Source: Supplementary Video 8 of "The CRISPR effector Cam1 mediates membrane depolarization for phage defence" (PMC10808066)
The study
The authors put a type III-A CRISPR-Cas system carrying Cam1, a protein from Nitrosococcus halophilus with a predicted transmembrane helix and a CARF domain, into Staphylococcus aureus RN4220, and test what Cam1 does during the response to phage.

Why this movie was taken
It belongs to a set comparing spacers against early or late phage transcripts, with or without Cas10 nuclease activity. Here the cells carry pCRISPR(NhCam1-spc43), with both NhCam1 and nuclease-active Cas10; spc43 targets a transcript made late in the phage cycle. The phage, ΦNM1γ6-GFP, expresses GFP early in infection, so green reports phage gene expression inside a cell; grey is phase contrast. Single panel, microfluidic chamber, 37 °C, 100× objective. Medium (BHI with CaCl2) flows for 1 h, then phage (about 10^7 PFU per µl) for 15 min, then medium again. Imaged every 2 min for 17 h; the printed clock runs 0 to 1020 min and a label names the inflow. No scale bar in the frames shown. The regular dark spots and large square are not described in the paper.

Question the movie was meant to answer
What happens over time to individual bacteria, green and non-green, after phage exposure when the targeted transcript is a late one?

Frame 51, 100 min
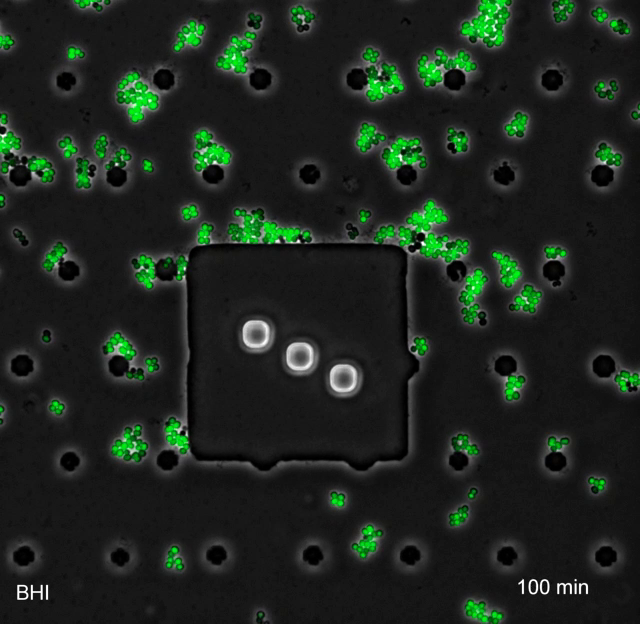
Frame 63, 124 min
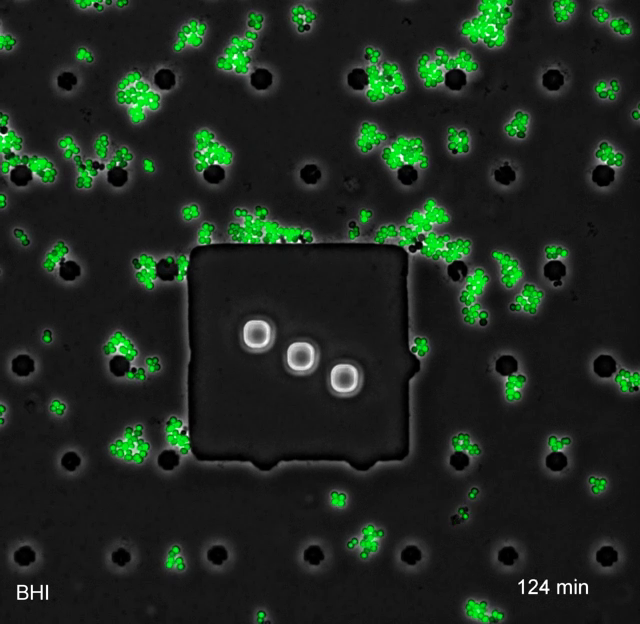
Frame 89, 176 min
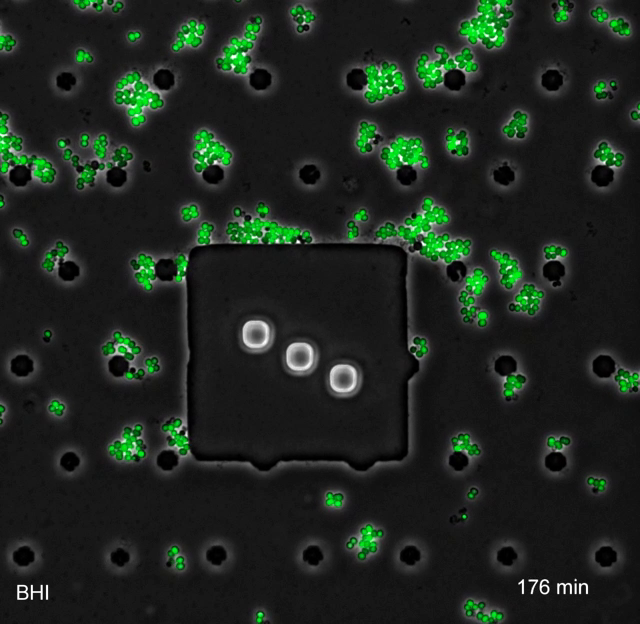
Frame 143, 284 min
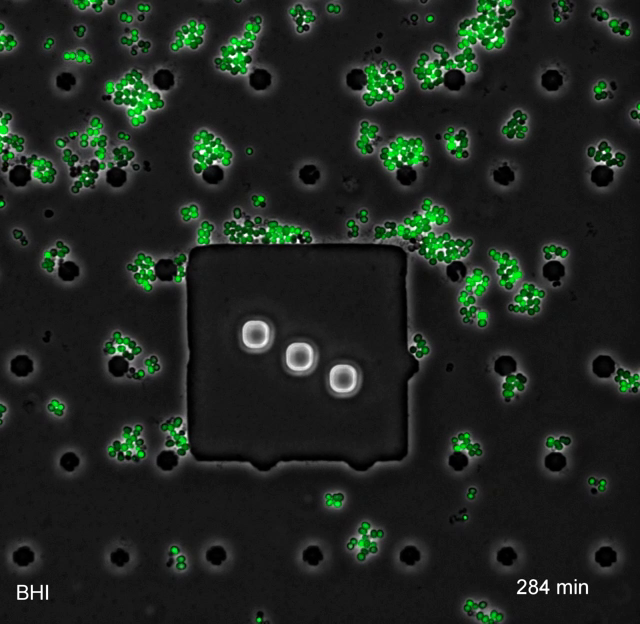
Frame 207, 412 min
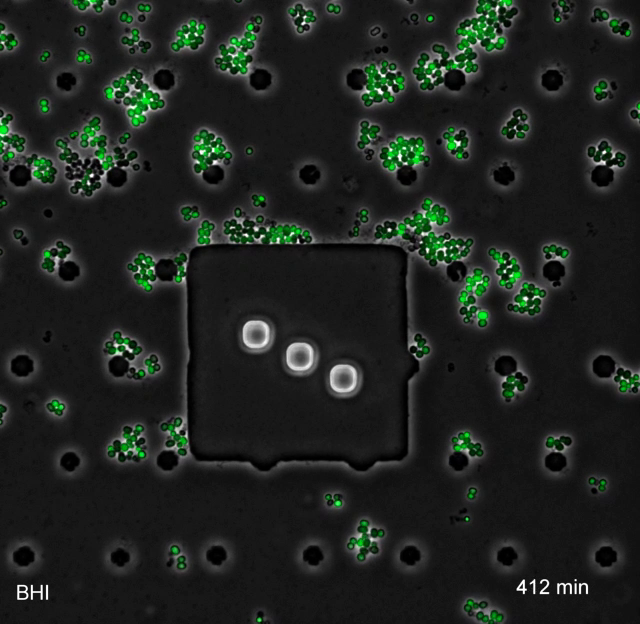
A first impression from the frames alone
A swollen GFP-negative cell appears to resume division and make normal-sized daughters. Seen: this cell enlarges without clear splitting by 284 min, then begins to pinch off normal-sized cells from about 300 min while staying GFP-negative. Established: DNA damage can block staphylococcal division while growth continues. Inference: growth continued while division was blocked and later released, as might follow transient Cas10 DNA cutting or an aborted infection. Its sister's GFP expression makes phage exposure plausible. That would be recovery invisible to a GFP-based definition of infection. Focus change or overlapping cells could mimic swelling.

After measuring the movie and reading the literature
Swollen cell divides again; delay predates phage
One bacterium with no visible sign of phage gene expression swelled to more than twice its area and then split into normal-sized cells, but it was already not dividing during the hour before any phage arrived, so phage or CRISPR damage did not start the delay.

The first reader saw a swollen, non-green cell that seemed to regain division and suggested transient Cas10 DNA cutting or aborted infection. The sighting is right (1 cell); the proposed cause does not fit the timeline. Tests that would show cause, an SOS reporter, DNA stain or no-phage movie, cannot be run here.

Seen. A single smooth-outlined coccus enlarges undivided and from about 294-298 min releases cells from its lower end. Fitted area rises from 34 px2 at 0 min to 40 at 58, 65 at 176 and 82 at 284 min. Daughters are 4.7-6.2 px across, like most neighbours. The mother shows no GFP above background, though the display is probably thresholded, so weak GFP could be hidden. One early daughter turns green from about 378 min: the lineage is not phage-proof.

Timing. Phage enters at 60 min. This cell and its partner already exist at 0 min, and 2 of 2 do not visibly divide in the phage-free hour, while the four cells beside them become eight by about 32 min. Phage-triggered Cas10 therefore did not start the delay. In Video 9, with nuclease-dead Cas10, 1 lone cell also enlarged undivided before phage, from 8.5 to 9.4 px; unlike the target it turned green from about 120 min and lysed or collapsed.

Against my reading. Slow growth as the reason for escape is not supported. A group of 4 undivided cells was green by 92 min, 4 of 4, and lost by 176 min; another enlarged cell turned green from about 100 min. Within this movie, cluster growth and GFP onset are uncorrelated (n=25), although they are correlated in Videos 9 and 10 (n=10 each), using a growth ratio that proved unreliable for moving clusters. Enlargement was uneven, fastest at 100-176 min and nil at 236-284, so a later stress remains possible.

Limits. Swell-then-divide was not seen in overviews of 5 other movies, which were not exhaustive; automatic searches failed.

Literature. The paper reports that non-green, presumably uninfected cells slowly resume growth, and Fig. 5e appears to show this very cluster. Passages and figures examined do not mention swelling or delay before phage. The nearest paper opened reports Cas10-dependent regrowth of arrested green cells. What remains new is one cell's history, and a practical caution: check how a founder behaved before phage before crediting its delay to immunity.

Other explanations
1. Cas10 DNA cutting or aborted infection started the block (first reader): about 3%. For: enlargement is faster at 100-176 min than before; its partner was infected; DNA damage enlarges S. aureus through SosA. Against: 2 of 2 cells of the pair were undivided before phage; GFP is early and spc43 late, so an immune response should follow GFP (inference; hidden weak GFP possible); 1 cell enlarged before phage with nuclease-dead Cas10.
2. Pre-existing delay prolonged by a silent infection or other stress: about 15%, compatible with the best explanation on origin. Untested.
3. Slow growth protected the cell from infection: about 20%. Against: 4 of 4 other undivided cells turned green with the main wave.
4. Overlap or focus: about 2%. Against: single smooth outline growing over hundreds of minutes.
5. Small cells come only from the other founder: about 1%. Against: pinch-off seen frame by frame; the other founder divides to its left from about 216 min.

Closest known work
Nearest: PMC11708336 (passages opened). Cas10 nuclease helps a subset of GFP-positive, Csm6-arrested S. aureus regrow after late-transcript targeting. Same: type III-A, late spacer, GFP phage, single-cell regrowth. Differs: Csm6, the regrowing cells had been green, no swelling in passages read. Left as new: one description of a GFP-negative founder that was undivided before phage, swelled, then divided.
PMC6851548 (passages opened): SosA blocks division and cells swell after DNA damage. Differs: drug-induced damage, no phage.
PMC10714784 (passages opened): proposes division delay in competent S. aureus. Weak resemblance.
PMC10761892 (abstract only): phages suspend replication in dormant hosts until they wake. Differs: other species.
PMC4822139 (abstract only): isogenic E. coli resume growth at different times. Differs: other species, no phage.

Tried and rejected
Slow growth protects from phage: first looked strong, but that set held debris and pillar pieces; restricted to clusters that turned green it vanished in this movie, and a 4-cell undivided group was infected on time. Automatic searches for swollen cells failed: checks returned mostly background and tetrads, and a check missed both positive controls. No prevalence is claimed. A dark round body at about x=50, y=212 appears between frames 132 and 134 and does not divide: not a second case. The other dark founder's early green signal falls from 57 to near 0 between 124 and 132 min; a lost overlapping or lysing neighbour is likely, not resolved.

